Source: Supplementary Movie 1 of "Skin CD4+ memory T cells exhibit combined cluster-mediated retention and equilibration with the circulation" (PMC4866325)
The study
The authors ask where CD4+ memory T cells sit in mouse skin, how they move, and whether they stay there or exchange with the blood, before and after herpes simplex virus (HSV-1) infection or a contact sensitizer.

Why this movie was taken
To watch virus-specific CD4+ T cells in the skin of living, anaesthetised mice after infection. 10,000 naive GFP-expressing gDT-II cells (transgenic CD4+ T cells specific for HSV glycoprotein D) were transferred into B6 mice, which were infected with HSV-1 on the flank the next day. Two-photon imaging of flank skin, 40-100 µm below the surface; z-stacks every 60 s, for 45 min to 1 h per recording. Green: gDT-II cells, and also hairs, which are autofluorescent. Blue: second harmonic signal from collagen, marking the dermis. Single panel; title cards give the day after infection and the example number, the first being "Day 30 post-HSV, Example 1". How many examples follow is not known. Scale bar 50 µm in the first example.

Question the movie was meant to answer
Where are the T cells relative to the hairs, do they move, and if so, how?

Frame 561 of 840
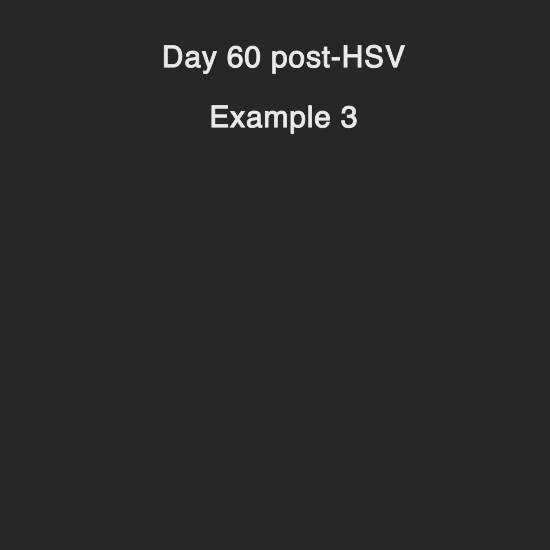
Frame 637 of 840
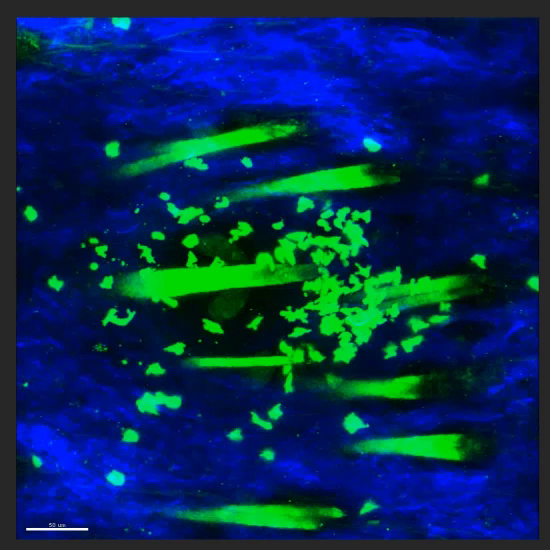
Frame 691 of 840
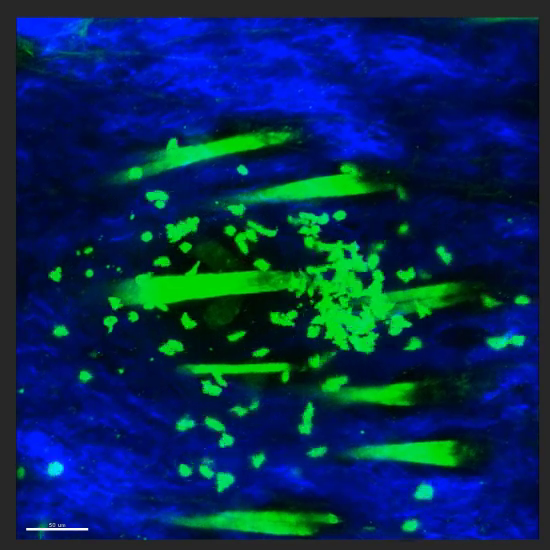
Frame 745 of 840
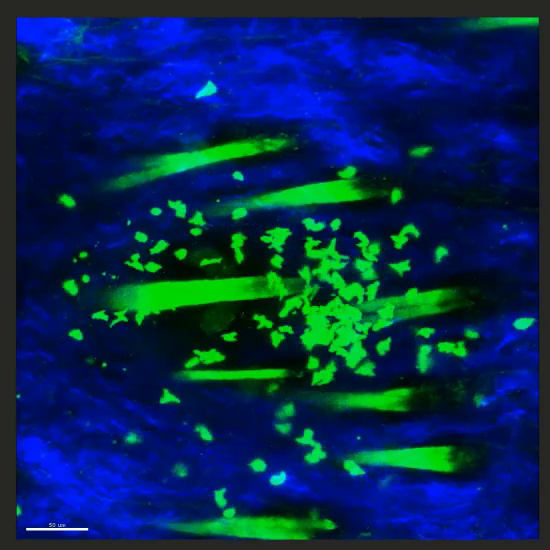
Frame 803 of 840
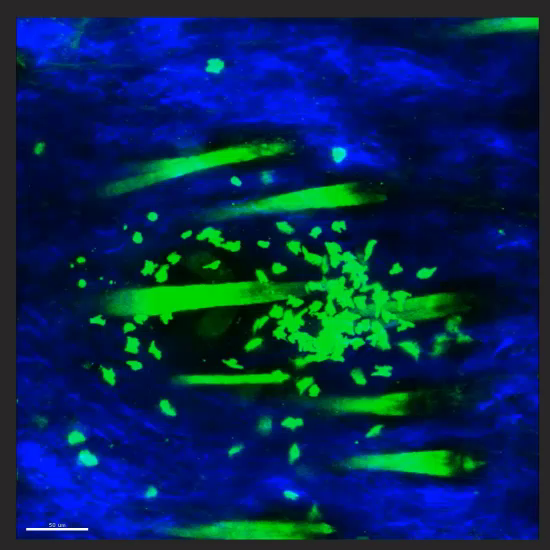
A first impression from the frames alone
A dense gDT-II crowd keeps one follicle level while its cells keep moving and nearby follicles stay sparse. Frames show most of about a hundred cells packed in one collagen-poor zone in every tissue view, while the crowd's outline changes each time and the lower follicles hold few cells. Clearance of infectious virus weeks earlier is established knowledge for this model. The steady address despite motile cells is therefore unexplained by the background. Inference: a local cue holds the population, such as chemokine, MHC class II-positive antigen-presenting cells, residual antigen, or a site once infected. A further guess is that cells gather at the nerve-rich collar below the sebaceous gland, where virus from latently infected sensory neurons could return to skin.

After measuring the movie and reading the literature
Restless memory T cells crowd one hair follicle
In one hour-long recording made two months after a herpes skin infection, virus-specific helper T cells crawl continuously yet stay crowded beside one hair while most neighbouring hairs have few, a behaviour the source paper already describes and traces partly to a chemical attractant.

After herpes virus has been cleared from mouse skin, memory helper T cells remain. The first reader noticed that at day 60 they stay crowded beside one hair although individual cells never settle, and asked what holds them.

Two limits come first. The mechanism cannot be tested in the movie, which labels no attractant, antigen-presenting cell, nerve or virus. And the steadiness is not general: the crowded zone keeps its share of cells in two of four recordings, while it falls in Examples 1 and 2 even after drift correction.

In the recording cited, the core is real. The densest spot stayed within about 18 µm by thirds, and a zone chosen early kept about 38% of visible cell area to the end, remaining the densest of 214 equivalent positions. Cell patterns inside changed as quickly as outside, while hairs barely changed. Six of eight shafts had at most a quarter of the occupancy beside the crowded one. 'Most of about a hundred cells' is too strong: the compact zone holds about 40%.

Uniform crawling at the measured outside speed would thin the zone to 14-25%. But cells that merely slowed inside would leave 25-34%, against an observed 38-41%, so this does not demonstrate attraction. Tracks near the crowd did look slower, though merging cells bias them, and radial steps showed no inward bias close by. Collagen-poor space alone is not enough: at equal collagen signal the zone was about seven times fuller.

The source paper already reports the behaviour. It says these cells swarm to one side of follicles, are confined yet as fast as others, and enter and leave in balance, using five movies. Only some follicles carry clusters, and infection raises the proportion. Aggregation is lost after pertussis toxin and depends partly on CCL5 from CD8 T cells and CD11b+ cells. Later work describes regulatory T cells doing much the same in inflamed skin.

So the chemokine and antigen-presenting-cell parts of the inference are supported by the paper, not by this movie. Antigen as a requirement is not supported: clusters form in naive and DNFB-treated skin, and CD4 cells gather at follicles lacking MHC class II. Almost no skin cells made interferon before rechallenge in the plot shown. Virus returning through nerves is untested. A follicle's infection history might still bias where large crowds persist, since acute virus infects follicles, but that is conjecture. The finding is ordinary for this paper and explained in outline.

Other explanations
1. Residual antigen or a once-infected follicle as a requirement: about 5%; as a contributor to which follicle is chosen, 10-15%. Against: clusters occur in naive and DNFB-treated skin; activated CD4 cells gather at follicles in MHC II-deficient mice; only 0.85% of skin gDT-II cells made IFN-gamma before rechallenge in the plot shown, and a mock-challenged section shows a CD4 follicle cluster without obvious HSV stain (B-cell-deficient mice). For: HSV infects follicle epithelium acutely, and previously infected skin has more and larger clusters.
2. Virus returning through nerves at the follicle collar: under 5%; untested, no nerve label. The isthmus bias exists in naive skin.
3. Local slowing or physical trapping without attraction: about 10% as the whole explanation. For: the slowing simulation nearly holds the crowd. Against: pixel turnover and the paper's tracks give equal speeds inside and outside, and pertussis toxin sensitivity.
4. Passive packing in collagen-poor space: about 5% alone. Occupancy rises as collagen falls, but at equal low blue it is 0.48-0.55 in the zone and 0.07-0.08 elsewhere.
5. Artefact (drift, still objects, hair, looped frames): under 2%. Projection overlap exaggerates packing. (Contributors are not exclusive, so percentages need not sum to 100.)

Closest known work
PMC4866325 (source, opened): same cells, same movie, same observation, with mechanism tests. Left over: only a density-over-time map of one crowd, which is a re-measurement rather than a new finding.
PMC8143438 (opened): regulatory T cells in inflamed mouse skin form dynamic perifollicular clusters with cells moving into, within and out, compared there with HSV-specific CD4 cells. Different cell type and stimulus.
PMC12336041 (opened): restates perifollicular CD4/APC clusters in trunk skin; in healed ear skin clusters are rare.
PMC12759086 (opened): MHC II+/CXCL10+ T-cell niches followed for weeks in ear skin; not follicle crowds after HSV.
PMC4133397 (opened): acute HSV-1 infects follicle epithelium; IFN-gamma production by effector cells ceases around day 7-8 with viral clearance. Effector phase.

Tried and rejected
Radial drift of tracks: mean three-step displacement +1.1 µm at 30-60 µm from centre, +0.5 at 60-90, -0.7 at 90-130, -0.5 at 130-200, SD 5-8; outward near the crowd, so it gives no support for capture, and no steps were available inside 30 µm. Null with local slowing: nearly holds the crowd, so my earlier claim that free crawling fails was narrowed to uniform crawling. Drift-corrected Examples 1 and 2: shares still fall, so a stable address is not claimed for all recordings. Collagen alone: rejected by matched comparison. The saturation check in a check was invalid (threshold set by one maximum pixel) and not used.

